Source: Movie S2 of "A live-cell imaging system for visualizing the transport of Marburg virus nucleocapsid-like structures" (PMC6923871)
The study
The authors express Marburg virus proteins from plasmids in Huh-7 human hepatoma cells, without infectious virus, to film nucleocapsid-like structures (NCLSs) outside BSL-4 laboratories, and use drugs to test the role of the cytoskeleton.

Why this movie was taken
It is the solvent control for the drug experiment; other movies use nocodazole (microtubules) or cytochalasin D (actin). Cells were transfected with NP, L, VP35, VP24, VP40, GP, a viral minigenome, T7 polymerase and VP30-GFP, then given 0.15% DMSO from 15 h post-transfection for 3 h before filming. Single greyscale panel: brightness is VP30-GFP, a fluorescent fusion of a viral protein that associates with nucleocapsids; a VP30-GFP signal is not necessarily an NCLS. No cell structures are labelled. The caption says 90 s recorded, one image every 2 s, but the file has 31 frames, so the exact time per frame is uncertain; no clock is printed. Scale bar 10 µm.

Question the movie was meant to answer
In solvent-treated cells, do the VP30-GFP signals move, and if so how far, how fast and in what manner?

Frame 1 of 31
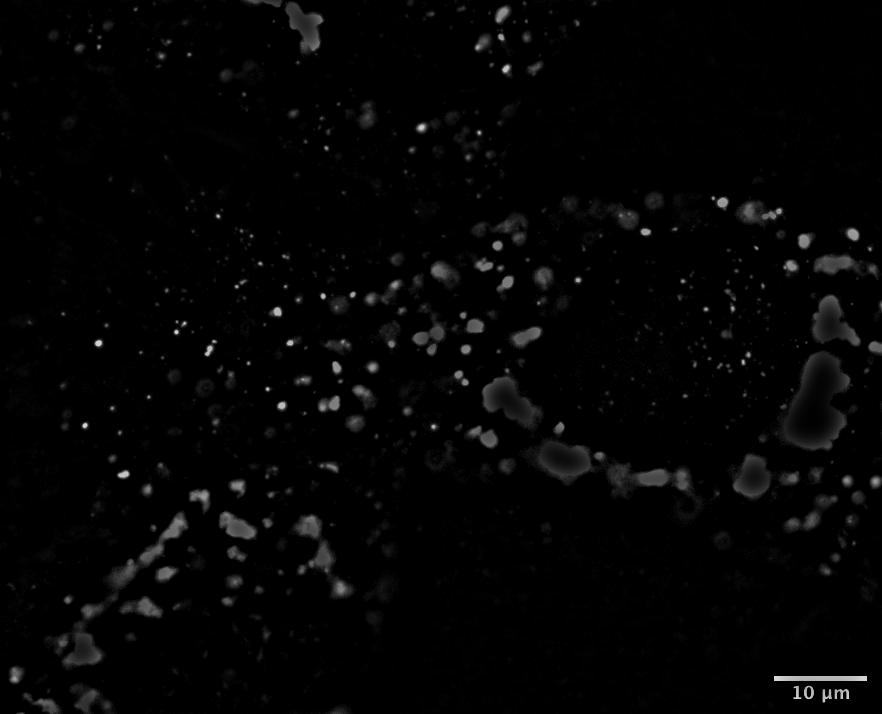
The system is a noninfectious reconstruction of Marburg virus nucleocapsid assembly in Huh-7 cells. In other work, NP coats RNA into a helix, and VP35 and VP24 help form the mature nucleocapsid; L and VP35 make up the polymerase, and VP30 associates with NP. Assembly occurs in cytoplasmic inclusion bodies. Released nucleocapsids, roughly a micrometre long, then travel to the plasma membrane, where VP40 directs budding with GP in the envelope. In infected cells that transport depends on actin polymerisation. This DMSO control asks what movement looks like with the cytoskeleton unperturbed by drugs, the baseline for the nocodazole and cytochalasin D tests.

By about 18 h after transfection, the cells have already gathered VP30-GFP into structures of very different sizes. Lobed masses, the largest about 10 µm long, and many rounded bodies of 1–2 µm are probably inclusion bodies; the dim centres of the largest may reflect image processing rather than hollow interiors. Scattered among and beyond them are much smaller puncta, some slightly elongated, which are the candidate NCLSs, though small protein aggregates could look the same. The masses partly encircle a darker area holding fine puncta, perhaps around a nucleus, but nothing marks nuclei or cell edges. One frame cannot show which signals move.

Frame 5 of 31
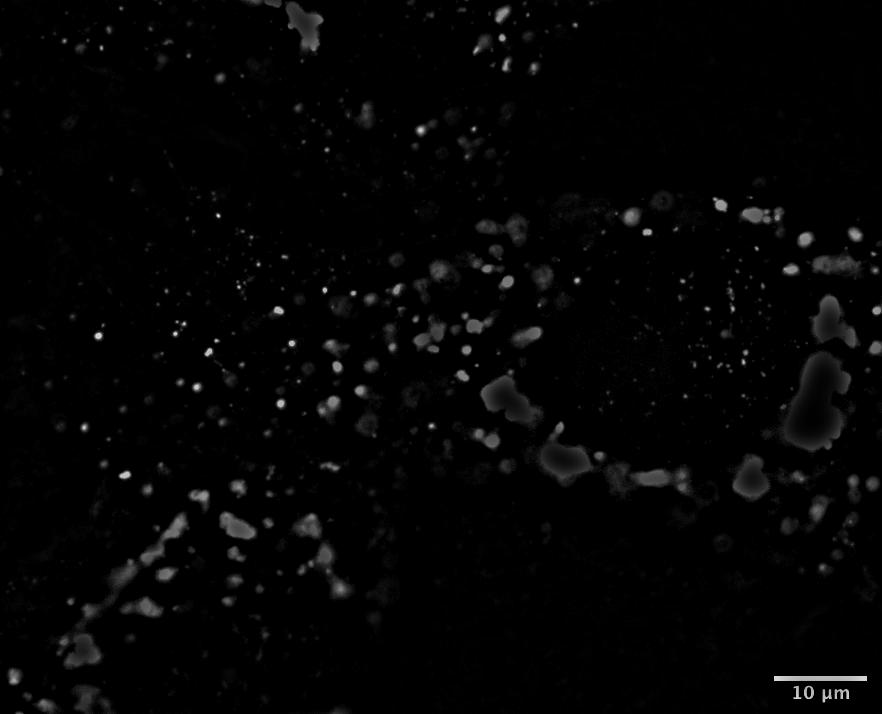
Over these four frame intervals, roughly 8–12 s, the cells keep their largest VP30-GFP masses almost fixed while a few of the smallest structures already travel in a directed way. Within the darker area, a faint, slightly elongated punctum glides about 1.4 µm along a nearly straight path, some 0.12–0.18 µm/s, while most of the brighter puncta around it shift only about 0.1 µm. That contrast argues against drift of the whole cell and fits transport of a single particle, a good NCLS candidate, though its motor is not shown. Beyond the body of small structures, a faint, thin process carries a signal at its tip; this resolves into two puncta, one staying at the tip and the other setting off toward the cell.

Elsewhere movement is mostly local. Several 1–2 µm bodies move by up to about a micrometre and pairs change spacing, which diffusion, cytoplasmic flow or brief driven steps could all produce. Others sharpen or fade, including one on the upper border of the darker area that goes from diffuse to compact; changes this fast more likely mean movement through the focal plane than assembly or loss of protein.

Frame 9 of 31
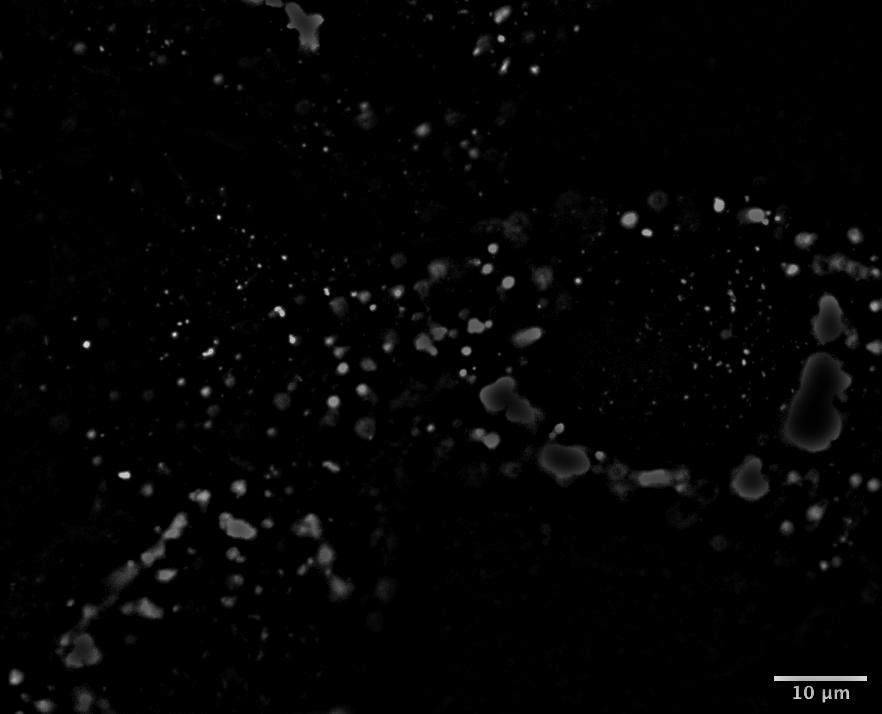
Directed movement of small VP30-GFP structures now shows at three places, with different headings. A bright, round punctum on the side away from the ringed darker area moves about 1.7 µm outward and slows in the last step, averaging some 0.14–0.21 µm/s. The faint punctum in the darker area continues on its line for another 1.3 µm. The one that left the tip of the thin process runs about 1.6 µm along it toward the cell body, while its former neighbour stays at the tip. In infected cells, Marburg nucleocapsids move at about 200 nm/s toward the plasma membrane and 100 nm/s along it and in filopodia (PMC4199773), so all three speeds fit actin-driven NCLSs, but neither their identity nor their motor is shown here. If the process is a filopodium, the last run is inward, opposite to delivery for budding.

A neighbour of the bright punctum drifts about 1 µm the opposite way, and a short, bright rod nearby stays put, so neither whole-cell drift nor a single flow explains the runs. Another compact body blurs almost in place, probably leaving the focal plane. The large masses and most puncta in the darker area remain nearly stationary.

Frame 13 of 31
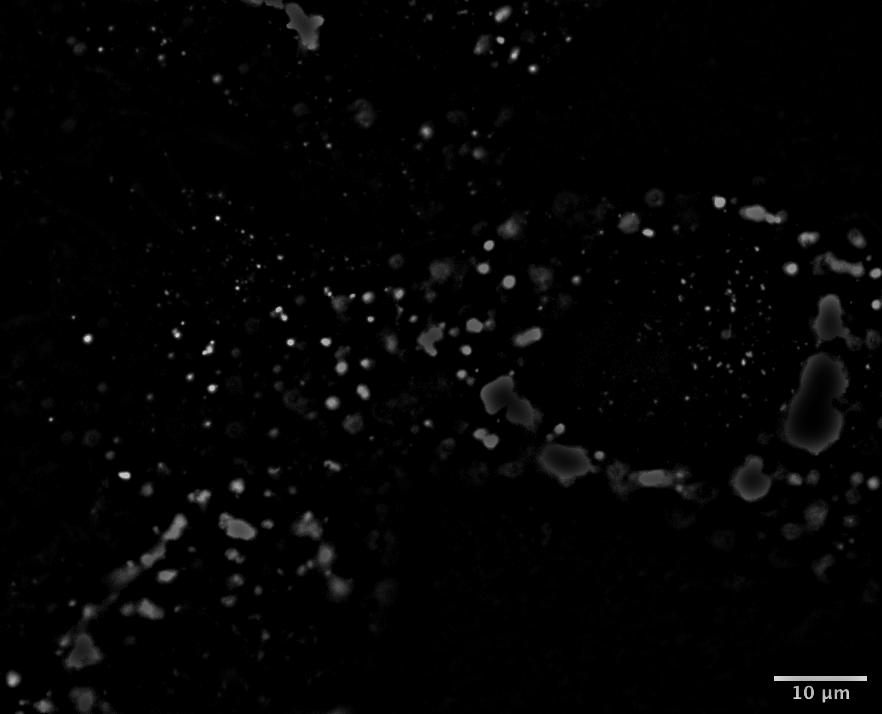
Two probable inclusions that lie a few micrometres outside the ring, touching at the start, join into one lobed body. Their boundary disappears within one frame interval, and they stay together for the next three without rounding up. That could be fusion of slow-relaxing material, adhesion, or overlap at different depths, so I would not infer liquid behaviour. A larger, two-lobed inclusion on the ring itself does the reverse, gaining a sharper cleft between its lobes.

Transport continues for some small VP30-GFP structures and stops for others. The bright punctum that had travelled outward edges a little further, then turns back, netting only about 0.7 µm. The faint punctum in the darker area keeps its heading for another 1.2 µm, and the one on the thin process reaches the group of puncta at its base, about 3 µm from where it began its run. Sustained and aborted runs therefore occur in the same field, as expected if each particle engages its transport machinery separately.

Two compact signals change from elongated to rounder, one then resolving into a doublet; tilting rods or paired particles could both do this. The bright rod, the largest masses and most other puncta in the darker area barely move.

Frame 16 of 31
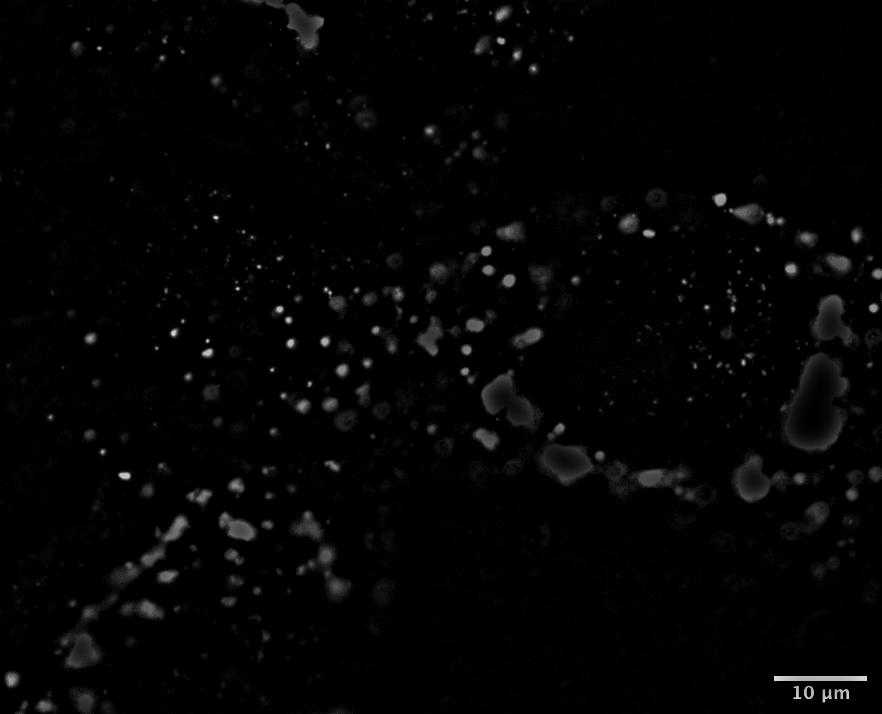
Small VP30-GFP structures are separating from larger bodies while single particles keep travelling. The faint punctum in the darker area adds another micrometre to its straight path, and near the outer margin of the cell cluster a punctum moves about 1.5 µm along what is probably the cell edge. Steady headings at some 0.1–0.25 µm/s favour driven transport over diffusion.

On the upper border of the darker area, a probable inclusion loses its short, lobed tail: a gap opens, leaving two small bodies about 2 µm or more from its centre. They could be nucleocapsid-like structures leaving an inclusion, but small bodies lay there, separate from it, before the tail formed, so docking or overlap followed by parting is more likely than release.

Nearer the middle of the cell cluster, a tight doublet opens to roughly 1.5 µm, so it was probably two particles rather than one tilting rod. Conversely, a two-lobed body just outside the lower inclusions becomes one elongated signal, through fusion or rotation.

The bright punctum that made the outward run remains nearly stopped, and its signal dims and broadens, probably leaving focus. The largest masses and most puncta in the darker area still hold their pattern.

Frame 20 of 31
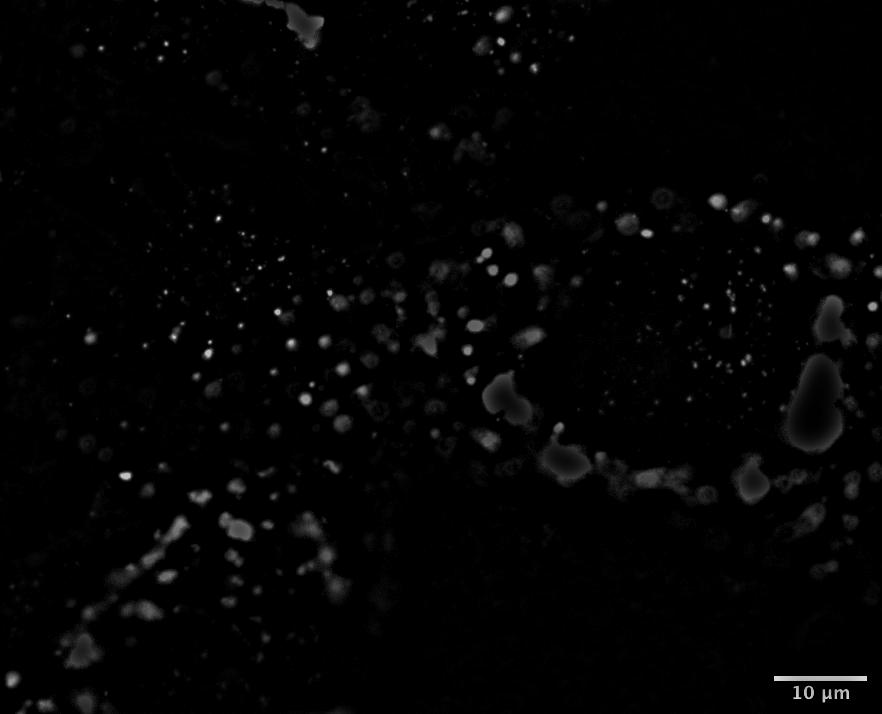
Over this interval the cells sustain two directed runs while most of their smaller VP30-GFP structures only jostle. The faint punctum in the darker area nears a stationary one, having covered about 6 µm almost straight since the start, some 0.11–0.16 µm/s. The one at the outer margin moves a further 1.2 µm along it, so its path follows the probable cell edge. In infected cells nucleocapsids also travel along the plasma membrane (PMC4199773), but no membrane is marked here.

Elsewhere, one rounded body turns compact and bright while its neighbour dims and broadens; such opposite changes fit separate movements through focus better than focus drift or bleaching. The doublet that had opened draws closer, then one member fades while the other stays bright, supporting two independent particles.

Contacts also change. A small body moves nearly 1 µm to touch an oval one, and another appears joined to a lower inclusion by a narrow neck; tethering, early fusion or overlap could explain either. The body formed by the earlier joining loses its upper arm, which becomes a faint, separate chain, through splitting or tilting out of focus.

The two bodies that parted from the upper-border inclusion do not travel on. The largest masses and most puncta in the darker area hold their places.

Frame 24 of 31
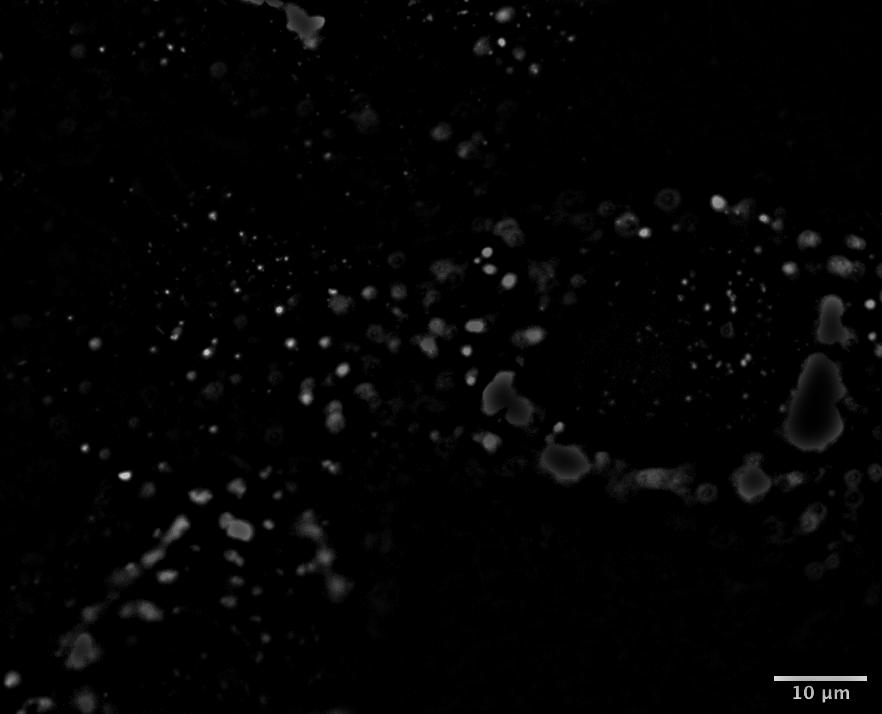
Single VP30-GFP particles complete or begin directed runs amid many local encounters. The travelling punctum in the darker area meets a stationary one, merges with it in the image for two frames, and then a slightly elongated signal emerges on the far side on much the same line, so it probably passed by rather than docked. The punctum following the outer margin ends about 3.8 µm from where its run along the edge began. Farther in, a faint punctum that had lingered beside a partner moves steadily outward for about 1.1 µm.

Among the bodies well away from the darker area, two rounded ones about 2 µm apart close in and line up in contact; they keep two lobes, so this could be docking, early fusion or overlap. Farther out, a short, rod-like signal resolves into two puncta about 0.8 µm apart, so it was more likely a close pair than one rigid nucleocapsid. Elongation alone therefore cannot identify an NCLS here.

The small body on the lower inclusion keeps its place and narrow neck throughout, which favours a physical link over a passing overlap. The large two-lobed inclusion keeps its cleft, so its lobes have probably not merged. The other large masses and most puncta in the darker area still hold their pattern.

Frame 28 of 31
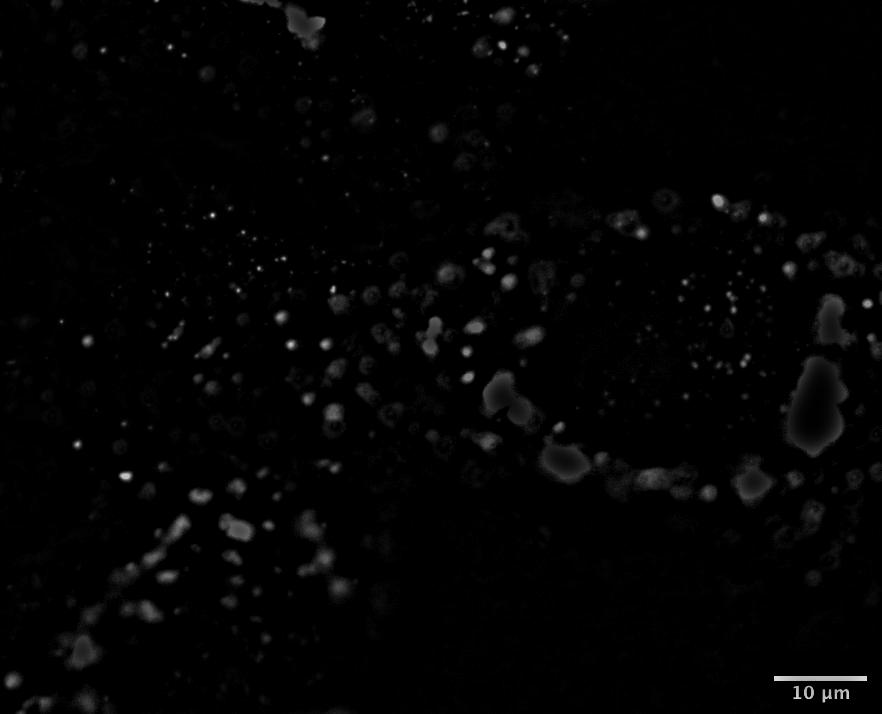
Small VP30-GFP structures in the outer part of the cell cluster move outward together over roughly 8–12 s. Two faint puncta about 1.5 µm apart travel side by side for some 1.6 µm each, and a third continues its run for a further micrometre, at about 0.08–0.2 µm/s. Other puncta nearby hold their places, so whole-cell drift is excluded; the parallel paths could reflect a shared track, local flow or separately driven NCLSs. In the darker area, the elongated signal that emerged beyond the stationary punctum advances 1.5 µm with its long axis along its path, as a rod-shaped nucleocapsid would. If it is the same particle, it has covered about 8.5 µm since the first frame.

Where the two inclusions outside the ring had joined, two touching bodies become bridged by a continuous neck and stay that way, favouring adhesion or slow fusion over a passing encounter, though overlap remains possible. Several neighbours dim and broaden in place, again suggesting movement in depth.

The large two-lobed inclusion shows a distinct boundary between its lobes, so they are probably in contact or overlapping without full merging. The largest mass begins to bulge at its lower end. Most other puncta in the darker area remain confined.

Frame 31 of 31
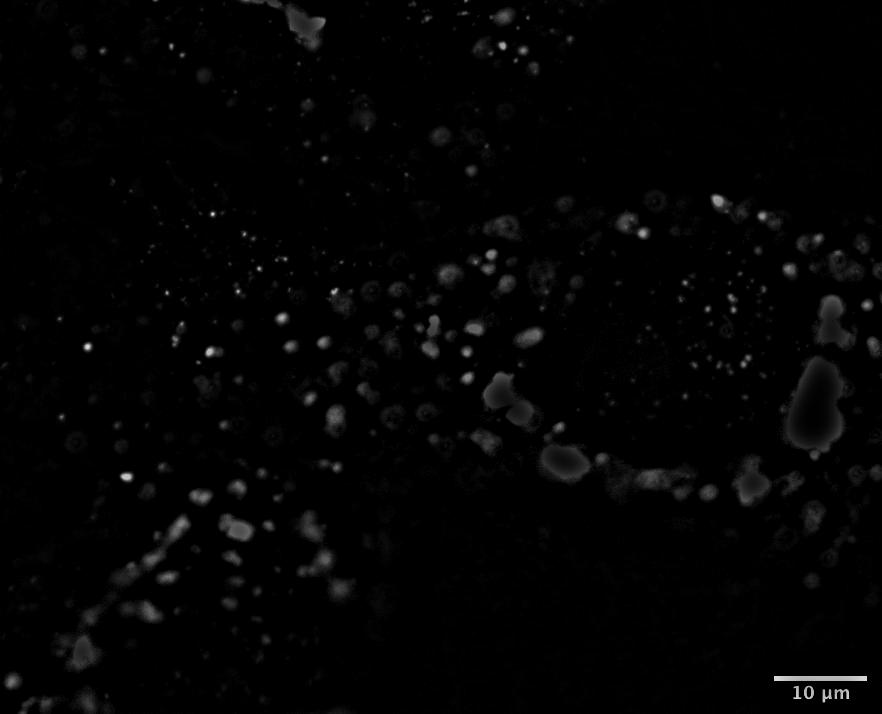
A small VP30-GFP body appears to leave the largest inclusion. The bulge at the mass's lower end narrows into a bud and, in the last frame, lies as a separate rounded body, with a second small lobe still against the surface. Detachment of material is one reading, and the direct sight of a release this movie otherwise lacks; a particle sliding out from above or below the mass would look similar, and the movie ends before it travels.

Outward transport continues at a slower pace: the punctum that had left its partner has now covered about 3.3 µm since starting out, and one of the side-by-side pair a similar distance. A rounded body above the probable inclusions moves about 1.2 µm toward the darker area, sharpening as it enters focus, so not every movement is outward. One punctum that had shifted outward fades to a faint ring nearly in place, more likely leaving focus than disassembling.

The inclusion next to the largest mass narrows at its waist, showing that even a bulky structure can deform, or that two bodies are sliding apart. The bridged pair outside the ring also thins at its neck, weakening slow fusion as the explanation. In solvent, then, large masses and most darker-area puncta stay put, while a minority of small structures run for several micrometres.

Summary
Huh-7 cells expressing Marburg virus proteins sort VP30-GFP into structures whose mobility differs with size and place. In other work, nucleocapsids form in inclusion bodies and then travel by actin polymerisation to sites of budding (PMC9333320). Here, 31 frames span 60–90 s, depending on the true interval. The largest masses, probably inclusions, stay in place, as do most puncta in the darker area. Many smaller bodies jostle, meet, separate and move through focus. A minority of small puncta run in a directed way. One crosses the darker area almost straight for 6 µm in frames 1–20, passes a stationary punctum, and probably goes on to about 8.5 µm by frame 28. One leaves the tip of a thin process and runs about 3 µm inward in frames 4–12. One follows the probable cell margin for 3.8 µm in frames 13–24. Several move outward in frames 18–31, two of them side by side. A bright punctum's outward run of 1.7 µm in frames 5–9 stops and partly reverses. By frame 31 a small body has budded from, or slid out beside, the largest mass.

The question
Yes: in solvent-treated cells some VP30-GFP signals move, in two manners. Most jostle locally or make excursions of 1–2 µm. A minority make smooth runs of about 3–8 µm that last most or much of the movie, at roughly 0.1–0.2 µm/s, with outward, inward and edge-following headings. These speeds match the 100–200 nm/s reported for actin-driven nucleocapsids in infected cells (PMC4199773), though paths there averaged 16 µm, longer than any followed here. Stationary neighbours rule out whole-cell drift. The movie alone does not prove that the runners are NCLSs or what drives them. In the companion movies, an identical search for straight runs over 2 µm finds many in untreated cells, fewer but still many with nocodazole, and none with cytochalasin D, which supports actin over microtubules; each condition is a single movie.

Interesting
First, the darker area holds both extremes: most of its puncta shift no more than about 0.2 µm in the whole movie, while one glides through them. The stationary puncta could be tethered, or lie above or below a nucleus; the runner makes a purely nuclear location unlikely for all of them. I am confident of the contrast, not of its cause. A nuclear stain, z-stacks and single-particle tracking would test it.

Second, contact between inclusions rarely completes as fusion. Two bodies outside the ring join at frames 9–10, then lose an arm, and the bridge seen there later thins by frame 31; a separate two-lobed inclusion on the ring shows a cleft from about frame 12 that becomes a clear boundary. The material could be gel-like, or separate bodies may overlap in depth; confidence is moderate. Photobleaching recovery and fast three-dimensional imaging would distinguish these.

Third, a punctum travels away from the tip of a thin process while its neighbour stays there. In other work Marburg virus buds mainly at the sides or tips of filopodia (PMC4199773), so inward traffic would be unexpected for export. The run is clear; that the process is a filopodium is a guess. Membrane and actin markers would test it.

